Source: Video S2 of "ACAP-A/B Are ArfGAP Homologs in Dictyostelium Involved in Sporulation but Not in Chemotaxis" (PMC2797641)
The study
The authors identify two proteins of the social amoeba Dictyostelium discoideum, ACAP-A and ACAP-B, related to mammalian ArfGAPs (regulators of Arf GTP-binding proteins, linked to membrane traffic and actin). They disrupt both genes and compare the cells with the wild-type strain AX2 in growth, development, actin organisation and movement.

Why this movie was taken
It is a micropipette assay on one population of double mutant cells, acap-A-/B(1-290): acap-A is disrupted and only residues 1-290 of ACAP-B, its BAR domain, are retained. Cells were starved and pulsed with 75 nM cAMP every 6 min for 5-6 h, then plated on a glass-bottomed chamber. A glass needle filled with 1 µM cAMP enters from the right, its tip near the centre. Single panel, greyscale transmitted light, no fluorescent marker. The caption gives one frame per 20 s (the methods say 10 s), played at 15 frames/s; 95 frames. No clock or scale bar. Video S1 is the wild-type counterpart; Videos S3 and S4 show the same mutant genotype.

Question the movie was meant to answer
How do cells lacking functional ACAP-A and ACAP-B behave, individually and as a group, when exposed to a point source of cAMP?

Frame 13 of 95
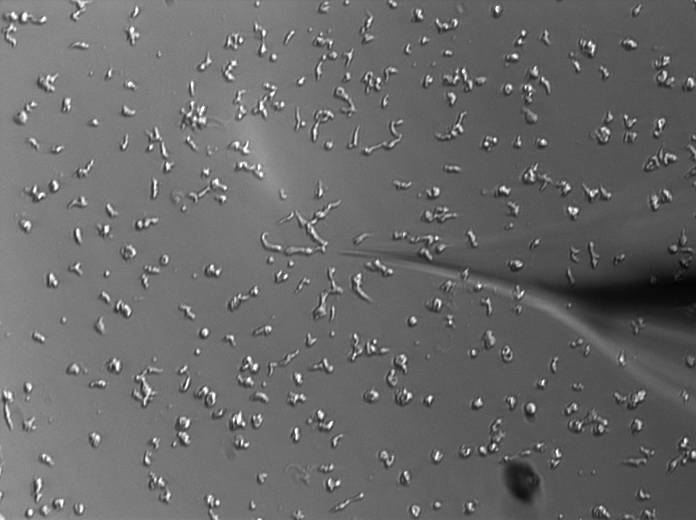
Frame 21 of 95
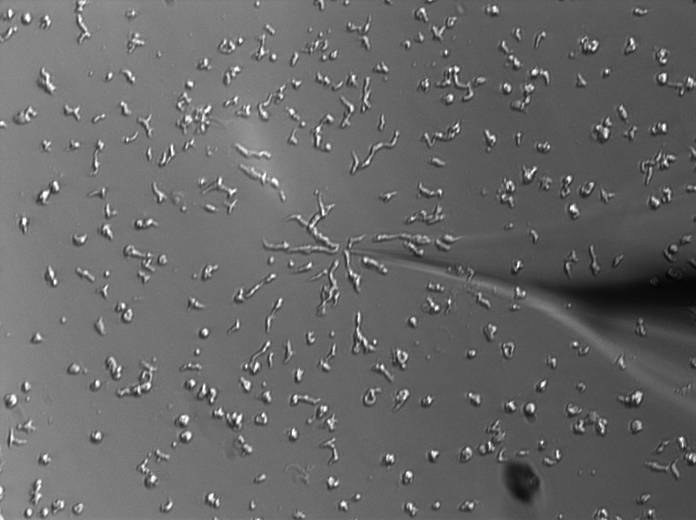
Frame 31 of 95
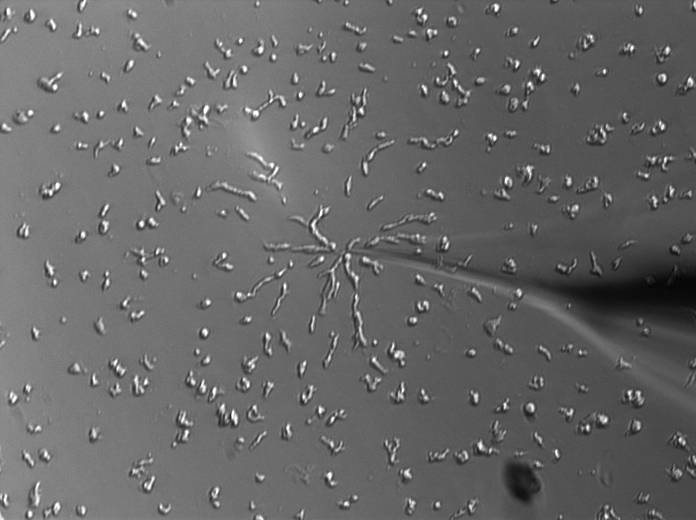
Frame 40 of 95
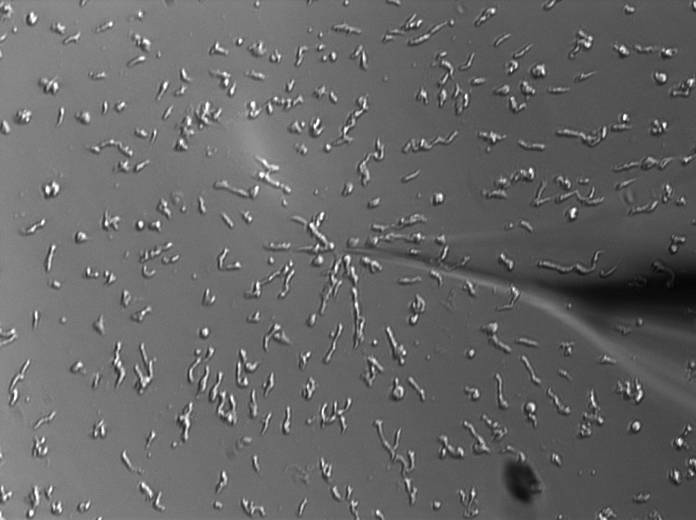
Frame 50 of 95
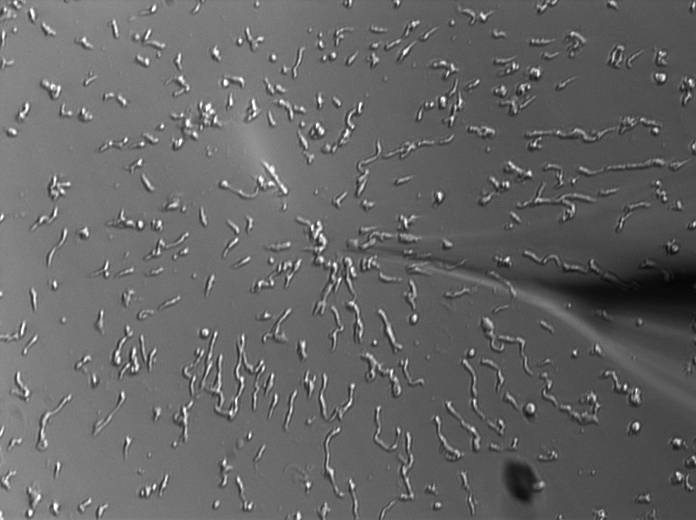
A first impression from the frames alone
Abrupt pause around the tip, followed by near-synchronous polarisation of distant cells. Seen: after about 27 frames of steady recruitment, inner files stop gaining ground and many nearby cells shorten within one to three frames. Rounded distant cells then elongate together, mostly in frames 33-46. Known: in Dictyostelium a sharp rise in cAMP makes cells pause or round briefly before they repolarise, and relayed waves recruit distant cells. Inference: this could be the first relayed wave, started when the gathered cells became enough to fire together. A slowly widening needle gradient fits the suddenness poorly, but a jump in needle output would fit.

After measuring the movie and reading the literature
Sudden cell freeze, then wider recruitment
In one mutant and one wild-type movie, amoebae gathering at an attractant needle suddenly stop and then far cells start crawling in too; a jump in what the needle delivers is a plausible but untested cause, and a signal passed between cells is not excluded.

The cause cannot be tested from these files: there is no pressure log, no dye in the needle, no cAMP reporter and no relay-blocked strain. What can be tested is the event itself, and it is real.

When starved Dictyostelium meet a needle leaking cAMP, nearby cells crawl in first. In Video S2 recruitment stays within about 210 px (130 µm) for 27 frames; beyond that, inward drift averages zero. Then the inner cells stop. Their inward motion goes from 0.59 to -0.16 px/frame within two or three frames, and a few shorten (3 of 11 at 110-160 px). The slowing reaches about 310 px, with a weaker and later dip beyond. Over the next two to six frames distant cells begin to move toward the tip and elongate, and they keep coming. The stage did not shift, and far-cell motion argues against a missing frame. 'Synchronous' means within several frames, and shortening is modest.

The same sequence occurs in 1 of 3 other movies, the wild-type Video S1, so it does not need the mutation. Videos S3 and S4 lack it, but distant cells there already drift inward at the start.

A sudden rise in cAMP is known to make these cells round and repolarise, the 'cringe' (PMC3096608). A step in needle output would also explain the lasting increase in reach and the absence of a second pause. In wild type the needle visibly moves just before. But the evidence is thin: needle movement precedes 1 of 2 events, none is seen at frame 27 of the main movie, and several needle steps in the four movies, including frames 10-12 of the main one, are not followed by a freeze. I therefore give it about 50%.

A first relayed wave, as the reader proposed, stands at about 25%. Far recruitment does run outward in the main movie (half-rise at transitions 30, 32, 33), and the amount of cell material within 110 px is the same at both events (58.9 and 60.8), which a crowd threshold would predict; within 50 px it differs twofold (18.4 and 9.1). Against it, the change lasts and no second pause appears. A needle step that also triggers relay gets about 15%.

The paper does not report the pause; Fig 6 shows only the start and 25-30 min, and Methods give no needle pressure or adjustments. What is left as new is a known cell response seen across a population, in two movies. A caution follows for these two recordings only: their onset of wide recruitment comes at different frames, about 10-12 and 30-33, for an unknown reason.

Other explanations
1. First relayed wave from the gathered cells, about 25%. For: this genotype streams and aggregates normally, which the authors take as relay; far recruitment is ordered outward in the main movie (half-rise 30, 32, 33); the crossing time also fits a relay wave of several hundred µm/min; cell material within 110 px of the tip is the same at both events (58.9 main frame 27, 60.8 wild type frame 10, cell equivalents), which would fit a crowd threshold. Against: no later pause in the main movie, lasting change, and only half as much material within 50 px in wild type (9.1 against 18.4). The crowd comparison therefore decides nothing.
2. Needle step that also triggers relay, about 15%. Fits the 2-6 frame lag of outer cells, which may equally be time to polarise.
3. Recording gap or interval change, about 3%. For: frame difference up slightly at 27 (0.51 against 0.46). Against: far cells show neither a jump nor a lasting fall.
4. Slow widening of a steady gradient: poor fit, since near-tip cells stop or slip back abruptly.
5. Mutant-specific behaviour: poor fit, 1 of 1 wild-type movies shows it.
Remaining 7%: unknown, for example flow or medium disturbance.

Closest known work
Nearest: PMC3096608 (opened) describes the 'cringe': sudden global rise in attractant, rounding, then repolarisation. Same sequence in single cells. Left as new here: only its appearance across a population around a needle with a wider recruitment range, in 2 of 4 movies, cause untested.
PMC10865387 (opened): outward cAMP waves at about 6 min intervals with adaptation. Differs: no repeat seen here.
PMC3547869 (opened): synchronous periodic shape and contact changes in starved cells, rounding subtle. Differs: periodic, no needle.
PMC9630474 (opened): adapted cells still respond to a stronger stimulus. Principle only.
PMC3795335 (opened): relay and adaptation; 1 µM needle with dye, sometimes moved. No matching freeze in the passages read.
PMC3642071 (abstract only): relay in migrating groups.

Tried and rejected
Stage shift: none. Needle drift as a clock: too noisy before frame 42. Background brightness: changed equally away from the needle at 27-28, uninformative. Aspect ratio by radius: too noisy for a front speed. First flow run gave no output. Positive control: Video S3 outward activation is resolved bin by bin (half-rise 66, 69, 73, 76, 79, 94), so the method sees a slow front; whether it is relay is unknown. Video S4 spikes at 27, 42 and 51, two with needle shift (27, 51), lack the signature. My earlier arguments that fewer cells had gathered in wild type, and that every recording has a delivery event, are withdrawn: material within 110 px is equal, and only 2 of 4 movies show the event.

